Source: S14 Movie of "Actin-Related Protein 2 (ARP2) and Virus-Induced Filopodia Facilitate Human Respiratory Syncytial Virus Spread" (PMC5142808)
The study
The authors infect cultured human lung epithelial A549 cells with respiratory viruses, mainly respiratory syncytial virus (RSV), and study how the actin cytoskeleton and an actin-nucleating protein relate to infection.

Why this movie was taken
It is one of three parallel movies comparing RSV, human parainfluenza virus type 3 and human metapneumovirus (HMPV); this one is HMPV. The cells are A549 stably expressing LifeAct-TagRFP, which labels filamentous actin (red). They were infected with HMPV carrying a GFP gene (0.1 infectious units per cell), so green reports viral gene expression in a cell. The caption mentions no siRNA treatment. Single panel, live confocal imaging, 63x objective, 37°C. Frames are about 6 min apart; the caption says 24 to 48 h after infection, but the printed clock (h:min:s) starts at 0:00:00 and reaches 19:46:48. Scale bar 40 µm.

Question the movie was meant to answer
How do the shape, cell edges and position of green and non-green cells behave over time, and does the set of green cells change?

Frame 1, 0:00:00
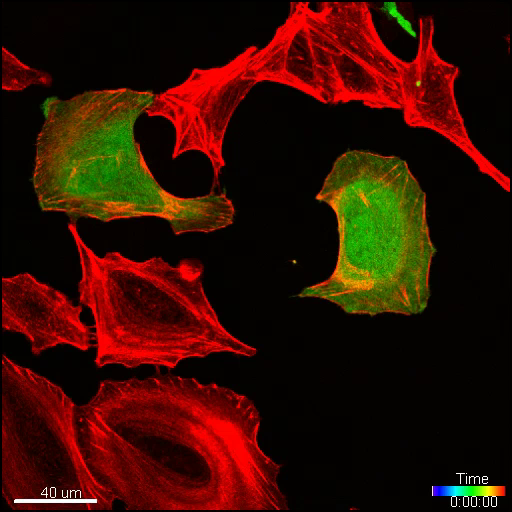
A549 lung epithelial cells spread, hold their shape and crawl by means of actin: stress fibres pull on adhesions to the substrate, a thin cortical network supports the membrane, and polymerisation at the edge pushes out lamellipodia and filopodia. HMPV is an enveloped negative-strand RNA virus that replicates in the cytoplasm, and here its genome also carries GFP, so a cell makes GFP only once viral genes are being expressed. The movie asks whether such cells change shape, edges or position, and whether more cells join them.

At the start, infection is sparse, as expected at 0.1 infectious units per cell. Two whole cells express GFP, which fills the cytoplasm and the central nuclear region; a bright GFP-positive piece at the top margin may be part of another cell. Both remain flat and attached, with actin-lined concave edges strung between adhesion points, short peripheral spikes and no long filopodia. One stands alone with a tapered corner, perhaps a retracting tail; the other touches a GFP-negative neighbour. Many GFP-negative cells show denser LifeAct-marked stress fibres, but reporter level varies between cells, so this need not be viral. They may be uninfected or not yet expressing detectable GFP. One frame cannot show movement.

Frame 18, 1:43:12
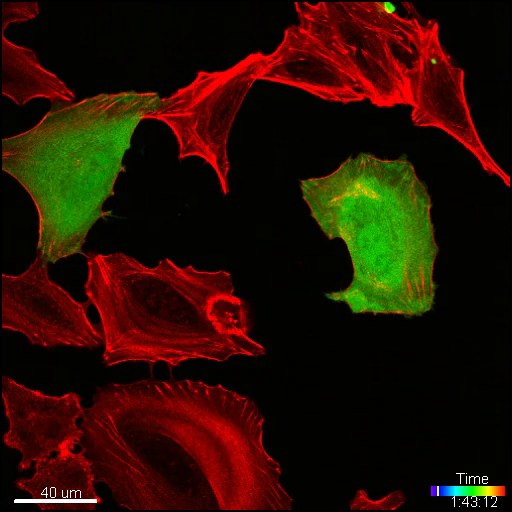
The GFP-positive cells are still fully motile, so HMPV gene expression has not shut down their actin machinery. The one touching neighbours crawls away from its long arm. It pushes out broad, actin-driven lobes on the opposite side and below, while the arm narrows to a LifeAct-rich strand by about 1:03. By 1:26 the strand has let go and withdrawn, leaving short spikes on the rear edge. Probably myosin tension overcame the last adhesions. The new lower lobe now reaches GFP-negative neighbours. The isolated GFP-positive cell extends a lobe beside its concave edge and shortens its tapered corner, supporting the retracting-tail reading, but its body barely moves.

At lower left, a GFP-negative cell rounds up by 1:03, is two cells by 1:26 and respreads by 1:43, consistent with mitosis. Another forms transient actin rings, probably dorsal ruffles. No additional cell has become visibly GFP-positive; the fragment at the top margin has shrunk to a spot, so its identity remains unclear.

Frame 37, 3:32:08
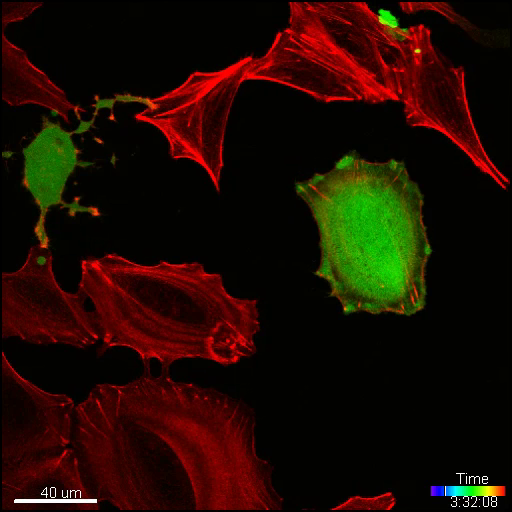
The GFP-positive cell touching its neighbours enters mitosis. It stays flat with stress fibres until 2:52, then pulls in fast: its footprint falls from about 3,000 to 1,000 µm² by 3:14, its stress fibres disappear, and LifeAct concentrates in thick arms still held at old contact sites, as when a dividing cell rounds up but keeps its last adhesions. From 3:09 to 3:20 a GFP-poor bar crosses the body, probably the metaphase plate excluding GFP. At 3:26 it is replaced by two GFP-poor masses about 19 µm apart, and at 3:32 they are about 24 µm apart, which is what anaphase would produce. So HMPV gene expression has not kept this cell from segregating its chromosomes.

No cleavage furrow is visible by 3:32, however. Instead the body starts to widen, its arms thin, bead and partly break, and GFP-positive fragments lie nearby, so the outcome is uncertain. Total GFP is still nearly unchanged, which argues against gross membrane rupture so far. Nearby GFP-negative cells stay flat.

The isolated GFP-positive cell fills its concave side with new lobes and gains a fuller outline, with small GFP-rich bulges at its rim. The lower-left daughter cells spread flat. At the top margin more of the compact GFP-positive body enters view, and to its right another cell slides in a thin lamella with GFP only slightly above that of non-expressing neighbours.

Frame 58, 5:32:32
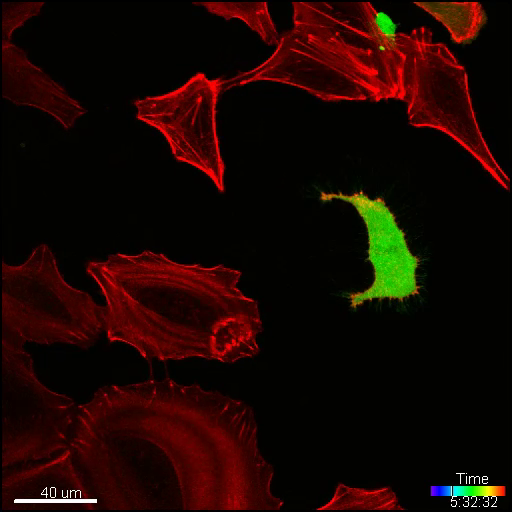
The first GFP-positive cell dies instead of dividing. After 3:32 no furrow forms between its separated chromosome masses, which fade from view by about 3:49. Its body swells, its LifeAct-marked rim vanishes and the remaining LifeAct becomes diffuse, so cortical actin is lost just when a contractile ring should form. LifeAct signal has roughly halved by 3:49 while most GFP remains; GFP then drops steeply after 4:00 and is gone by about 4:29. This order suits collapse of the cortex followed by a leaking membrane, as in lytic death during late mitosis, though the final remnant may have floated off. Nothing here shows whether infection, imaging stress or a faulty mitosis was the cause.

The isolated GFP-positive cell stays spread until about 5:21, with short actin bundles anchored at its corners. By 5:32 it has contracted into a narrow crescent, without visible stress fibres and with LifeAct in spots along its rim. Fine fibres radiating over its former footprint are probably retraction fibres, left where adhesions held. A faint GFP-poor band already crosses its middle, so it is probably entering mitosis too. Its rim bulges had persisted at attached corners, so small protrusions seem likelier than blebs.

GFP-negative cells remain spread, one repeatedly forming the actin ring. The weakly GFP-positive cell at the top right brings more of its body into view; new expression is unproven.

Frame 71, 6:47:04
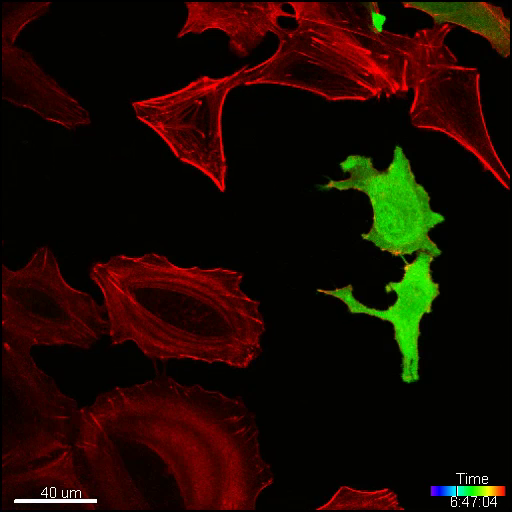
The isolated GFP-positive cell completes mitosis. Between 5:38 and 5:49 a sharp GFP-poor bar lies across its long axis, probably the metaphase chromosomes excluding GFP. By 5:55 a furrow pinches the rounded body, and by 6:01 two GFP-positive daughters meet at a narrow LifeAct-rich neck, as expected of a contractile actomyosin ring, while small blebs cover the upper one, away from the neck. HMPV gene expression is therefore compatible with complete division, although the first GFP-positive cell reached chromosome separation and died without a furrow.

Small actin-containing remnants stay attached where the mother had adhered. The upper daughter reconnects to them and spreads back along them, so they probably guide it. By 6:24 the daughters have pulled apart and push out blunt lobes. By 6:47 they touch again, the upper one flat with a nuclear outline visible, the lower one extending a long process away from its sister.

GFP-positive cells have thus increased by inheritance, not demonstrated spread. The weakly positive top-right cell remains dim, and neighbouring GFP-negative cells stay spread.

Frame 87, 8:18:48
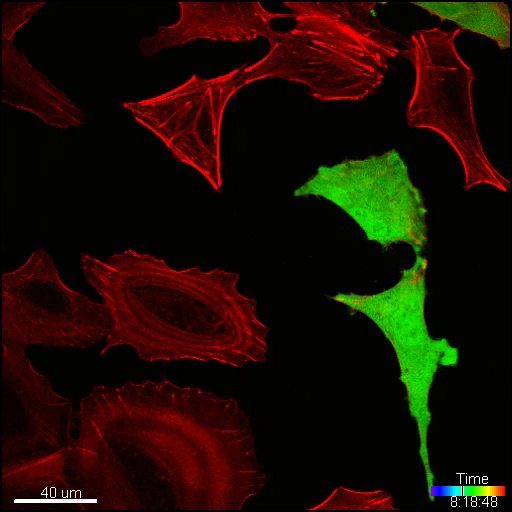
The two GFP-positive daughters are rebuilding a spread, adherent shape after division, so HMPV gene expression still permits protrusion and adhesion. The upper daughter fills the gaps between its early lobes and becomes a broad fan with a smooth concave edge. The lower one drives its process away from its sister by roughly 50 µm in the first hour, nearly 1 µm/min. After about 7:50 the tip stalls and the shaft thins, while a side lobe starts near 8:01 and is prominent by 8:18. Protrusion has probably shifted there while the old tip stays anchored.

From about 7:32, short LifeAct-marked bundles appear at corners and beside the sister contact, suggesting that adhesions are maturing under tension. The contact itself shrinks to a narrow bridge, probably residual cell–cell adhesion.

GFP-negative cells stay spread, with transient ruffling in the oval one. The compact GFP-positive body at the top margin shrinks to a small fragment by about 7:40, either dying or leaving the field. The weakly positive top-right cell looks somewhat brighter, hinting at rising viral expression; no other cell has clearly turned positive.

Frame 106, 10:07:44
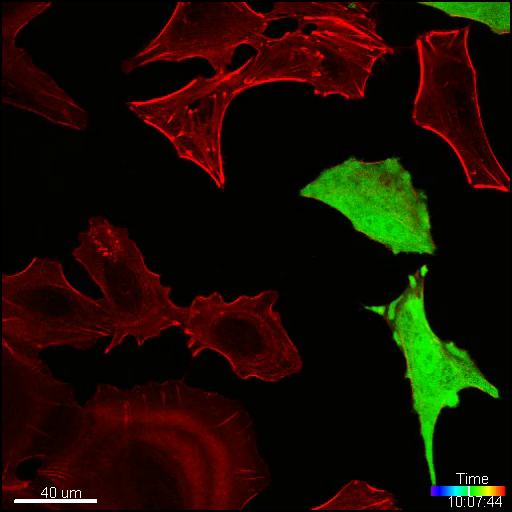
The lower GFP-positive daughter is switching its direction of protrusion, so its actin system is still remodelling normally. Its side lobe becomes an arm that advances about 30 µm by 9:10, then mostly widens, while the older process thins and its tip begins to draw back. On the sister-facing side, LifeAct-marked bundles fade and the corners thin into beaded, strut-like attachments, consistent with retraction from old adhesions. The bridge to the upper sister thins to strands, and a clear gap separates them by 10:07. The upper sister stays broadly spread.

The oval GFP-negative cell divides. Its actin rings vanish by 8:36, it contracts by 8:53, and two daughters joined by a LifeAct-bright neck are respreading by 9:16. A GFP-negative cell in the upper cluster probably divides at almost the same time: it retracts by 8:58, is compact at 9:10, and at 9:16 two bodies lie on either side of a gap. They spread against each other with bright actin at their junction, and a border between them is visible by 10:07.

The top-right cell's GFP is brighter still, supporting rising viral expression. No other cell has turned positive.

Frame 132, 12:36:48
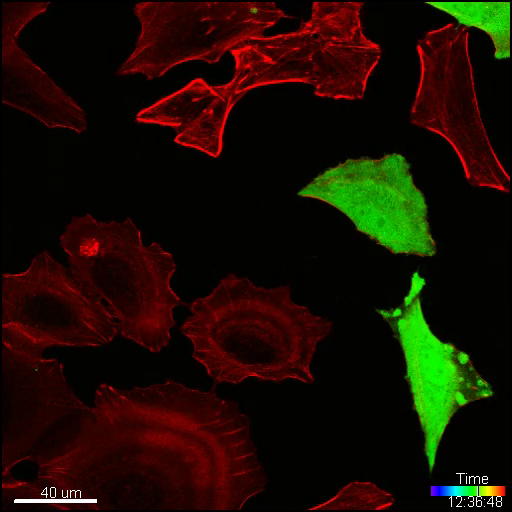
The GFP-positive lower daughter now shifts cytoplasm in and out of a nearly fixed outline, more than it extends. Its side arm empties of cytoplasm by 11:10–11:16, refills by about 12:00, and by 12:36 is again a thin, GFP-poor sheet, with GFP-rich bulges and its outer corner still attached. The sister-facing attachments thin in the same way, the old process shortens by several micrometres, and the body brightens, probably because it is thicker. Cortical tension is probably drawing cytoplasm inward in bouts while old adhesions hold. The cell stays spread with a visible nucleus, so this is neither mitotic rounding, unlikely only 6.5 h after the last division, nor the swelling seen as the first cell died. Its sister barely moves.

A triangular GFP-negative cell in the upper cluster divides: spread at 10:30, it is round at 10:59, with its stress fibres gone. By 11:22 it is two cells, which then rebuild actin-rich edges. Farther down, a daughter of the oval GFP-negative cell spreads radially and forms concentric actin arcs, typical of retrograde flow.

The top-right cell gains GFP and advances; no new GFP-positive cell is evident.

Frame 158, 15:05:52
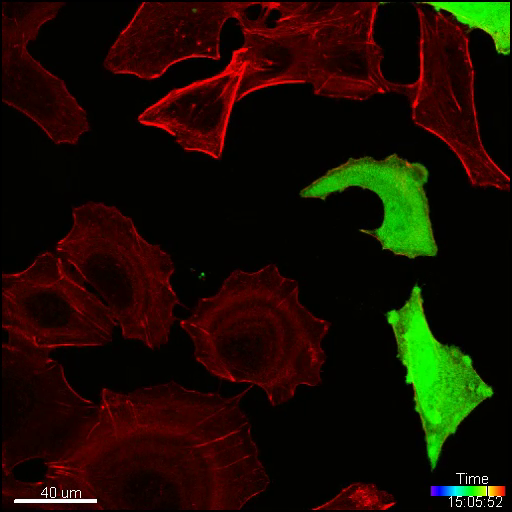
The lower GFP-positive daughter reverses its latest thinning. Cytoplasm gradually refills its GFP-poor side arm by about 13:45, and the gap between its sister-facing attachments, still thin at 13:45, has filled by 14:20. Protrusive actin is probably rebuilding the sheet along adhesions that never let go, although small GFP-rich bulges persist.

Its sister now retracts. Its upper part thins into a GFP-poor zone with bulges around 13:28–13:51, then refills. Between 14:20 and 14:42 its long lower edge gives way, and by 15:05 the notch is roughly 15 µm deep. The corners hold, and a LifeAct-lined spur marks a surviving attachment. Adhesions probably failed locally, letting cortical tension pull a smooth arc inward. The first GFP-positive cell also pulled in a free edge, but as it rounded for mitosis; this cell keeps a visible nucleus with its nucleoli and stays largely spread, so neither division nor lysis is under way.

GFP-negative cells stay spread; one in the upper cluster bridges to its right-hand neighbour by 13:28. No new cell expresses visible GFP.

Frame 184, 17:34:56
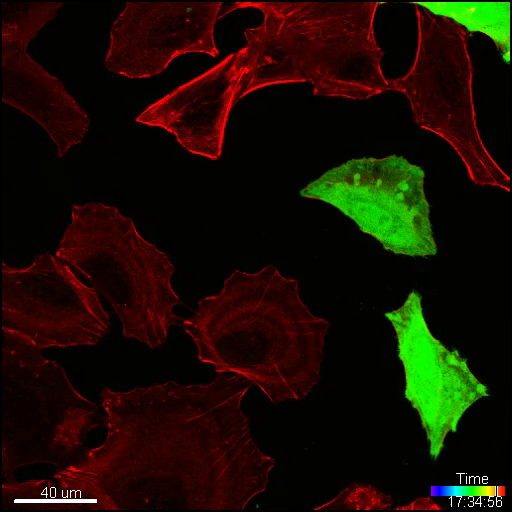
The upper GFP-positive daughter repairs its notch, so that retraction was reversible and did not lead to death. New cytoplasm fills most of it by 15:28. By 15:57 the edge spans the surviving spur, now a LifeAct-lined point on the margin. Protrusive actin probably advanced between adhesions that had held.

Afterwards the cell thins on its opposite side. Fine LifeAct-marked fibres cross it around 16:20–16:43, and by 17:34 its upper rim is a GFP-poor sheet dotted with GFP-rich globules. These are probably pockets of thicker cytoplasm; GFP alone does not identify them as viral inclusions. Cytoplasm thus shifts within a nearly fixed outline.

The lower daughter thins its side arm again by 15:46 and then partly refills it, while its lower tip retracts about 5 µm. It keeps bright GFP, so there is no sign of leakage.

The two daughters of the oval GFP-negative cell form actin-rich patches that flash on and off, each usually gone by the next frame or two, perhaps dorsal ruffles. The top-right cell's GFP brightens further, but no new cell turns visibly positive.

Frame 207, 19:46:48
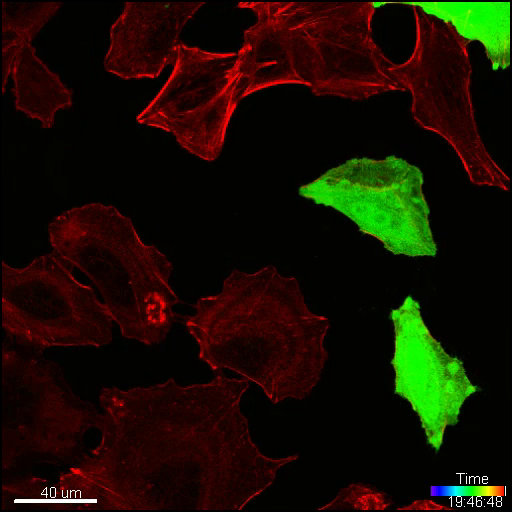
The two GFP-positive sisters end the movie alive and attached, about 13.5 h after their division, so HMPV gene expression has not forced either to collapse. The upper one keeps a nearly fixed outline around a shifting GFP-poor zone, which ends bordered by a GFP-rich rim. The lower one becomes more compact: its side arm and lower tip pull in by roughly 5 µm, while cytoplasm fills between its sister-facing attachments. Neither grows long filopodia.

GFP-negative cells remain more dynamic. Dotted actin patches keep flashing in both daughters of the oval cell, each for about one or two frames, so they turn over within roughly 10 min. Their texture could mean podosome-like clusters as well as the dorsal ruffles I suggested, although such a short life favours ruffles or endocytic cups. A cell descended from the triangular one extends to its left-hand neighbour by 19:00. At upper left, a cell rounds by 19:23 and respreads, possibly another division.

The top-right GFP-positive cell advances, but no new cell turns visibly positive. The GFP-positive set changed through one death in mitosis, one completed division, one brightening cell and the loss of the compact body at the top margin, with no visible spread to neighbours.

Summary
A549 cells move by balancing actin-driven protrusion and adhesion against cortical tension. HMPV-expressing cells, marked by GFP, kept this machinery working for most of the movie. One crawled away from its long arm, which detached by 1:26. It entered mitosis at about 2:57, with a probable metaphase plate from 3:09 and two separating chromosome masses at 3:26–3:32. No furrow followed: it swelled, lost its cortical actin and then its GFP by 4:29, probably dying with a leaking membrane. The isolated GFP-positive cell rounded in the same way by 5:32 but furrowed at 5:55 and gave two GFP-positive daughters by 6:01. They respread, one extending a process about 50 µm long, and separated by 10:07. Afterwards they mostly stayed in place, repeatedly thinning and refilling between persistent adhesions; a notch opened by 15:05 and had largely filled by 15:57. Both were alive at 19:46. The top-right cell entered with GFP barely above background and grew steadily brighter. GFP-negative cells crawled, ruffled and divided, and most kept visible stress fibres or actin arcs.

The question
The movie answers this partly. GFP-positive cells changed shape strongly but reversibly, apart from the one that died in mitosis. Their edges carried lobes, short spikes and tapered processes, without long filopodia or a lasting bridge to GFP-negative cells (0:00, 8:18, 15:05, 19:46). In other work HMPV-infected A549 cells can form intercellular extensions, but not the extensive branched filament networks of bronchial lines (PMC5040343). Displacement was modest after the daughters separated. In the parallel RSV movie the main GFP-positive cell became far larger and grew conspicuous peripheral spikes and a long thin process; with one field per virus this is only suggestive. GFP-negative cells also remodelled, so these behaviours are not all specific to infection.

The GFP-positive set changed through death, division and one cell brightening. A compact GFP-positive body at the top margin was present at 5:32 and reduced to a fragment by about 7:40, dead or moved away. Expression thus appeared to rise in one cell, but whether it was newly infected or a slow first-round infection is unknown. I saw no spread to neighbours; with so few cells and a delay before GFP appears, spread cannot be excluded.

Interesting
1. Two HMPV-expressing cells entered mitosis with different outcomes: one gave two GFP-positive daughters, the other separated its chromosomes but never furrowed and died (3:09–4:29, 5:32–6:12). At least three GFP-negative cells completed division nearby. I am confident of the completed division and fairly confident of the failed one, since the GFP-poor plate and its two separating masses are visible. Infection may weaken the cortex needed for cytokinesis, or this may be chance or light damage. A chromatin marker with anillin or myosin imaging in many infected and mock cells would tell. Division can also multiply GFP-positive cells without new virus entry; viral RNA staining would show whether genomes are inherited.

2. The daughters formed GFP-poor sheets with GFP-rich bulges and few visible stress fibres (12:36–19:46), unlike their mother at 0:00. The sheets emptied and refilled more than once, so cytoplasm redistributes; weaker actin bundling from infection is possible but of low confidence, because bright GFP masks LifeAct in the overlay and mean LifeAct signal falls by about half across the field. Phalloidin, z-stacks and GFP-only controls, plus viral nucleoprotein staining of the bulges, would help.

3. GFP-negative cells made recurring dotted actin patches (16:20–19:46) and earlier rings (5:32). The patches usually last one or two 6-min frames, which suits dorsal ruffles or macropinocytic cups better than stable podosomes. Stretches I checked of a mock-infected movie (siControl-treated) show edge ruffles but no comparable patches; it holds only a few cells. Faster imaging, cortactin and Tks5 staining, and dextran uptake could identify them.

